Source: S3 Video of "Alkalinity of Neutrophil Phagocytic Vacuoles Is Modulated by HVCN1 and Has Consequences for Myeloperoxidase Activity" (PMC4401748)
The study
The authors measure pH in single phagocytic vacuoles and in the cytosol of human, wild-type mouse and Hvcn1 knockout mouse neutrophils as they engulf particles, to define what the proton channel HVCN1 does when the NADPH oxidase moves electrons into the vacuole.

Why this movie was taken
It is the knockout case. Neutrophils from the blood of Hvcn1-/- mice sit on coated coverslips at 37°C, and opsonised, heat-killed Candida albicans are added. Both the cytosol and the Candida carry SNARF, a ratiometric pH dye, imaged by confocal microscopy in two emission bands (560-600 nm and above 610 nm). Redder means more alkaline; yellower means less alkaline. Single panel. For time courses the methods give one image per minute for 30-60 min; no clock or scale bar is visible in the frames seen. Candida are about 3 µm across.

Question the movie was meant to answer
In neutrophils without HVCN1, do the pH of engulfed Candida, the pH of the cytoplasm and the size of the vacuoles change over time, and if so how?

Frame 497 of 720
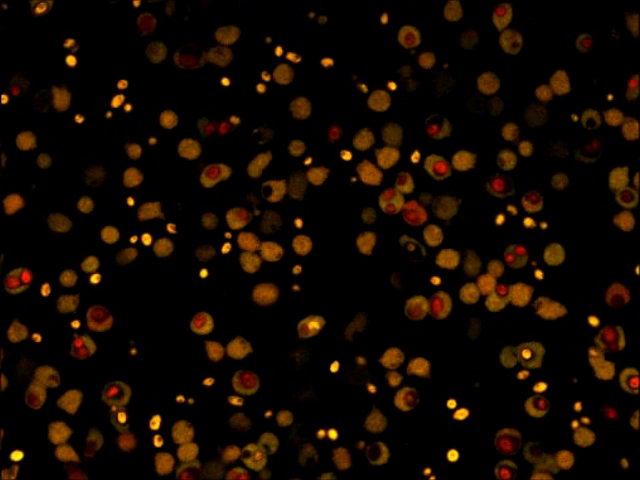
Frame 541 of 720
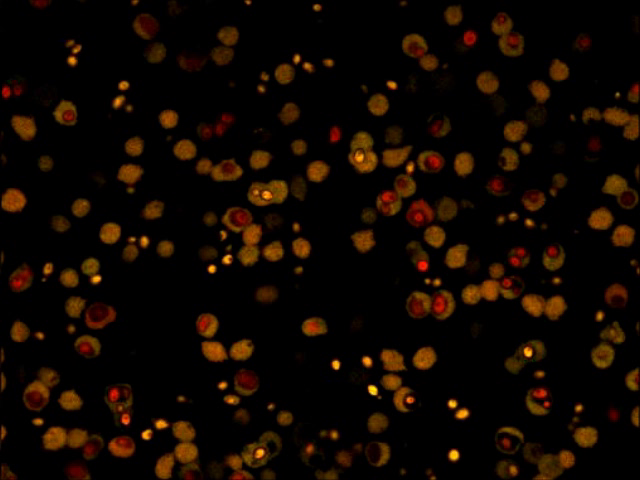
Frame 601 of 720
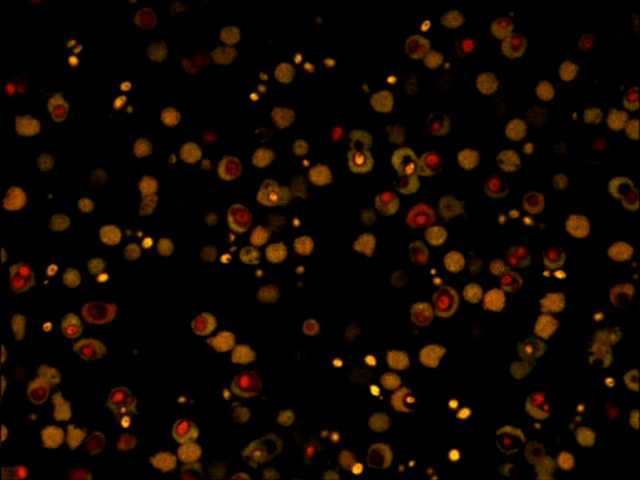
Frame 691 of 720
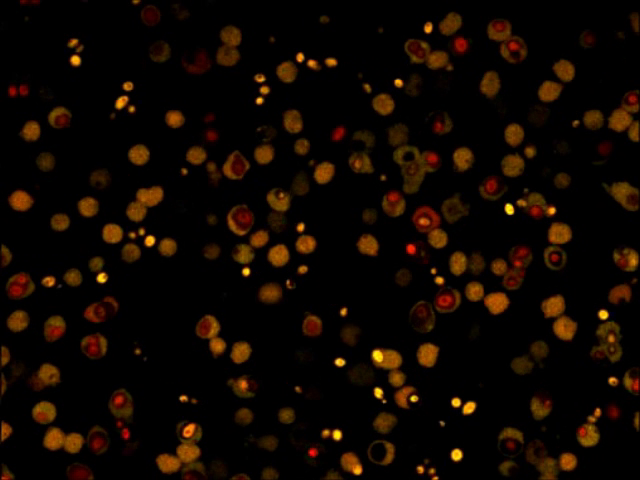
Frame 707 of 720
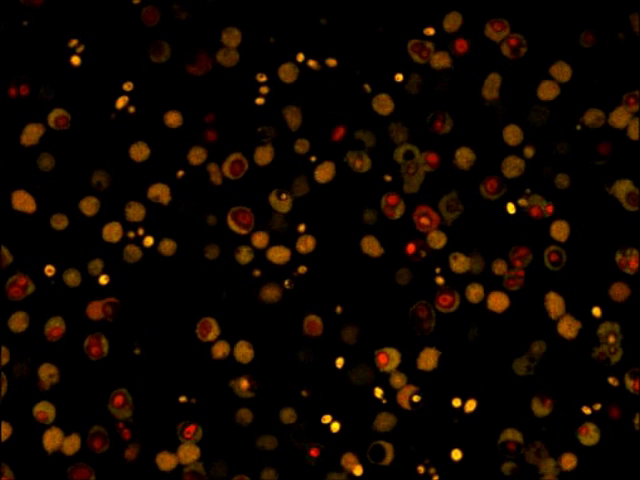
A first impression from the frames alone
A stereotyped vacuole-opening event: alkaline fluid is lost to a clear ring, then alkaline prey returns. Frames: in one host, alkaline contents stretch toward a touching yeast by 651. At 670 both hosts are elongated thin rims around clear space with a bright, less alkaline yeast inside and another small yeast at the pole. By 688 each shows alkaline contents again and the polar yeast is not seen; one host is smaller and round. Inference: the similar form suggests the existing vacuole membrane is reopened or reused for a second capture, exchanging its contents with medium and then resealing. Membrane inserted at the new cup could come from the old vacuole, like compound phagocytosis. Only one yeast is seen afterwards, so replacement is possible.

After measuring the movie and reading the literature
Alkaline neutrophil vacuoles briefly turn neutral, then recover
In one film of mouse neutrophils lacking a proton channel, six strongly alkaline swallowed yeast turned nearly neutral for a single picture and then alkaline again, four of them as another yeast was touching or entering the cell, which may mean that the vacuole briefly opened and resealed.

What is untested comes first. No external tracer, membrane marker or z-stack exists, so whether the vacuole opens and reseals cannot be shown here. Of the tests that could be run, lumen fluid loss was mixed and enrichment near free yeast was negative, with an insensitive detector.

What is seen is a brief loss of alkalinity. Neutrophils without HVCN1 make the vacuole around a yeast very alkaline. The movie is 44 held images. In host A the prey's red/green ratio goes 12.4, 1.8, 4.9 over three images and in B 3.4, 1.8, 4.5; free yeast sit at 1.5. B's touching neighbour and global brightness stay steady, which argues against focus or display effects.

Across S3 there are six clear red-yellow-red events at five image times, from 1,273 red-blob time points. Three of the six reach the free-yeast range and three stop just above it. A newcomer touches or enters in four of six. In two, C and D, resident and newcomer are yellow together and then red together. E and F show no newcomer, and at least four other second captures leave the resident red.

Did the fluid leave? Compared with 693 stable image-pairs, the lumen darkens beyond the null in B and E, is borderline in A, and does not in C, D or F. In A the lumen never turns red again, so prey recolours without visible return of alkaline fluid. The cytosolic rim does not become alkaline, unlike the rupture in S4.

Opening to the medium and resealing remains my best account, at about even odds. A sealed vacuole that fuses with a new neutral phagosome or pauses its oxidase is the main rival. Replacement of the prey is possible in A. Reuse of old membrane for a second capture is only a proposal.

Elsewhere the support is thin. One human host in S1 shows a partial drop and recovery in two prey, without lumen darkening or an entering newcomer. S4 shows neutral prey that is then expelled. S2 shows none, but has few alkaline vacuoles.

The source paper describes collapse and rupture with release. Fig 3G plots at least one trace that drops to about pH 7 and recovers, without comment in the text read; Figs 4 and 5 do not show it. Cells with more than one yeast were excluded from its analysis. Papers opened describe Candida expulsion and calcium cross-talk between phagosomes, not this recovery. The literature search was limited to open papers.

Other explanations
1. Sealed vacuole: transient neutralisation by an oxidase pause, acid granules, or fusion with a fresh neutral phagosome (about 30%). For: C, D, F and the S1 host show no lumen loss beyond the null, C's lumen green rises, and phagosome fusion would explain paired colour change in C and D; the paper describes a brief pH fall soon after uptake in wild-type mouse cells. Against: lumen darkening in B and E; E and F show no newcomer; the drop is to near free-yeast colour.
2. Prey replaced: red yeast lost, yellow yeast new (about 15%; plausible for A). For: A's bright touching yeast vanishes as a yellow one appears inside, and one yeast remains. Against: two yeast remain in C and D, the hollow outline of B's inner yeast persists, no newcomer is seen in E or F.
3. Rupture into cytosol (about 4%). Against: rim R/G not raised, whereas the S4 rupture host is visibly orange-red; recovery within one image.
4. Focus, optical section or display artefact (about 1%). Against: prey green rises sharply while neighbours and global brightness are steady; six events at five image times. A change of section could still hide where a newcomer went.

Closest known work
Nearest: PMC4401748 (source, opened). Same: vacuole rupture, prey reverting to neutral, and one Fig 3G trace that drops and recovers. Left as new: the reversible drop described and counted (6 events), including two in which resident and newcomer change together.
PMC5564471 (opened by keyword): same method; released Candida returns to its original colour. No recovery in the same host found.
PMC3430864 (opened by keyword): non-lytic expulsion of Candida from macrophages, <1%; full expulsion of live hyphae, no resealing around prey.
PMC11050620 (opened by keyword): in a macrophage line a second uptake triggers a calcium-flux marker on an earlier phagosome; cross-talk, but no pH loss or fluid exchange.
PMC10952784 (review, opened by keyword): nothing on later reopening in the passages found.
PMC12444860 and PMC6134096 (abstract openings only): pulsed PI3K signal on neutrophil phagosomes; hyphal damage to macrophage phagosomes.
Older work on sequential phagocytosis or phagosome fusion is a remembered lead, not found in these searches.

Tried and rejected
Focus, display scaling, repeated frames: rejected.
Lumen darkening as a general feature: not supported; beyond the null in 2 of 6 (B, E), borderline in A, absent in C, D, F and the S1 host. My earlier reading of dye loss in every event is withdrawn.
Enrichment near free yeast: none found (0-2 of 6; P 0.78 or more), with an insensitive detector that missed newcomers visible by eye.
First flicker detector: mostly prey leaving focus.
Host G (120,377; 261): main prey track unusable; lower prey 2.43 to 4.80; not counted.
S1: 31 automatic candidates (24 shown), mostly small fluctuations or moving prey; one host counted.
Host (531,203), 621-681: loses its contents and later holds a red yeast at its edge; not counted. Host (248,382), 621-681: red prey gives way to a bright yellow one and does not become red again; not counted.

